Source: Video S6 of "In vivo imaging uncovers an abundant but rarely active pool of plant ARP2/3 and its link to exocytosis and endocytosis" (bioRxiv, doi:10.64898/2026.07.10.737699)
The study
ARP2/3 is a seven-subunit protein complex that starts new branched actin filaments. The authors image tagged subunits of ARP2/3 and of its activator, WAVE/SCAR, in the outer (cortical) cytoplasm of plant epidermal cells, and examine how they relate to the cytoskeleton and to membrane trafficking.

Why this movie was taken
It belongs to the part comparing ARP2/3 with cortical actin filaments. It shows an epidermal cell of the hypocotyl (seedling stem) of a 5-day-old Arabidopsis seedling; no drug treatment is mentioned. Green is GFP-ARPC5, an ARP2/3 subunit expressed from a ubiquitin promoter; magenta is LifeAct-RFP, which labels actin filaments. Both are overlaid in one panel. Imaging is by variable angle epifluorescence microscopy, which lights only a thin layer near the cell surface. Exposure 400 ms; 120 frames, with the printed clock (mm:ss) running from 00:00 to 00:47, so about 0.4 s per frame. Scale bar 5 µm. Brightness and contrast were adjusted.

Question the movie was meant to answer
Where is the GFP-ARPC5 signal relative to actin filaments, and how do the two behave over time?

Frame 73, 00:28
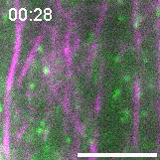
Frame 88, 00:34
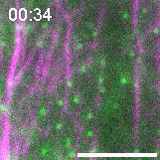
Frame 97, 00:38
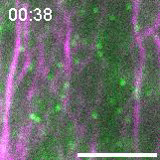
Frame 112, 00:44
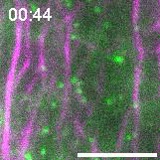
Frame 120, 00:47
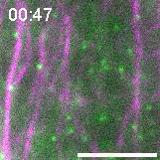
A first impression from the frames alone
ARPC5 spots stay numerous, some for seconds, where detectable actin has been lost. Frames: the right strand of the central pair recedes and is largely gone by about 00:38. ARPC5 spots in the widened zone do not decline with it and look at least as dense at 00:39, 00:40, 00:44 and 00:47 as on the strands; one holds its place for nearly three seconds. Known: ARP2/3 nucleates from the side of an existing filament, so a purely filament-bound pool should thin out when filaments go. Inference: a large cortical pool may sit on membrane, microtubules, an organelle or very fine actin, or may be tagged subunit outside the complex. The darker background in the gap makes spots easier to see, so a rise in number is less secure than their persistence.

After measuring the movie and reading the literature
Most ARP2/3 spots sit away from visible actin
In one plant cell, spots of a protein from the actin-branching machine remained, mostly away from visible filaments, in a zone where an actin strand faded, which illustrates the paper's own finding that most spots do not depend on actin.

ARP2/3 starts actin branches from the side of an existing filament, so its spots might be expected to vanish when filaments do. The first reader noticed that, late in this movie, GFP-ARPC5 spots remain in a zone whose actin strand has faded.

What could not be tested comes first. This is one strand in one cell; no more sensitive actin probe or second marker is present, so fine actin under the spots and the identity of whatever holds them are open. Whether the strand depolymerised or left the lit layer is also open.

The spots are real (1911 positive, 3 mirror-image peaks), and in frames 88-120, 171 of 203 in the widened zone lie off actin ridges. As LifeAct in that zone drops from 94 to 72 grey levels, spot density goes from 0.18 to 0.28 to 0.29 per square micrometre. Whole-field LifeAct is constant, and artificial spots are not easier to find on dark background. A true rise is unsafe, because frames 8-32 are poor in spots everywhere.

Two results narrow the claim. First, across the field, pixels that lost an actin ridge fell from 0.60 to 0.26, ending level with pixels that never had one (0.25); pixels that kept a ridge also fell, from 0.52 to 0.29. This fits a filament-linked share on top of a filament-independent baseline, but one cell cannot separate it from general change. Within the fading strand itself there are only 10 and then 8 spots, too few to decide. Second, long dwell in the late gap is not confirmed: 2 of 161 tracks there reached five frames, and the only one near three seconds sits on the strand's remnant. Two spots lasting 4-5 s off ridges occur earlier.

Overall, 29.5% of spots lie on ridges against 21.3% by chance. The best reading is that most spots are not held by visible filaments, with a small share that is.

The source paper already says so: 8.4% net overlap with actin over 29 regions, unchanged density after latrunculin B, unchanged density without NAP1, and a large reserve thought to be mostly inactive or partly assembled. It also examined microtubules, ER, exocyst and endocytic markers. An earlier fixed-cell study showed some puncta off actin but most ARP2/3-positive organelles touching bundles (PMC3709099). Fig. S3's pictures could not be opened. In what was read, this fading strand is not plotted, and it adds only a single-cell, drug-free illustration. Novelty is low.

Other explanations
1. Undetected fine actin under the spots (about 10% as main cause). For: averaging reveals faint filaments and the longest late spot lies on one. Against: unchanged density after latrunculin B in the paper. Untested here: the magenta bump at off-actin spots (16% of the green bump) is not evidence, since the tubulin movie also shows one (8%) and colour compression mixes channels.
2. The strand left the lit layer rather than depolymerising. Not excluded; whole-field LifeAct stayed flat.
3. Spots mainly filament-bound, with new ones arriving from elsewhere (under 5%). The lost-ridge fall points this way, but equal loss-level and never-actin densities (0.255, 0.252) and 171 of 203 off-ridge spots point against.
4. Dark-background visibility (under 5%): implants were not easier to find there.
5. Microtubules, exocyst, endocytic sites or organelles as holders: untested here. Paper: about 9 points net on microtubules, partial EXO84b, TPLATE and DRP1C overlap, no ER preference. Arc-like groups at frames 103 and 113 were not tested.
6. Tagged ARPC5 in partial complexes: paper finds density strongly reduced in arpc2, yet most ARPC5 foci lack labelled ARPC2. Untested here.

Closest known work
Nearest, opened: the source preprint 10.64898/2026.07.10.737699. Same marker, cell type and microscopy, same conclusion from many cells and a drug. Left as new: only following one strand in one untreated cell.
PMC3709099 (opened, passages read): immunolabelled ARPC4 in Arabidopsis leaf pavement cells; examples of puncta independent of actin filaments or bundles (Fig. 5D legend) and membrane-associated pools. Differs: fixed cells, larger structures, 100 of 112 ARP2/3-positive organelles touching actin bundles (the opposite majority), no abundant cortical puncta.
Not opened, search summary only: PMC6853982 (ARP2/3 with actin at autophagosomes), PMC2639383 (Arp2/3 puncta in filopodia).

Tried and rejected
A rise in gap spots: unsafe (early frames poor in spots field-wide). Noise peaks: rejected (3 vs 1911). Contrast bias: rejected by implants; a first implant test with spots too faint (25-35 levels) found almost none and was discarded. First counts included title text, giving false static 10-frame tracks; redone from row 40. Seconds-long late dwell off actin: not confirmed (0 of 126 tracks of 5 or more frames). Net flow: image correlation peaks at zero shift (title rows still included). Strand-pixel test: came out against a strict 'no change' field-wide, too few spots in the zone itself.

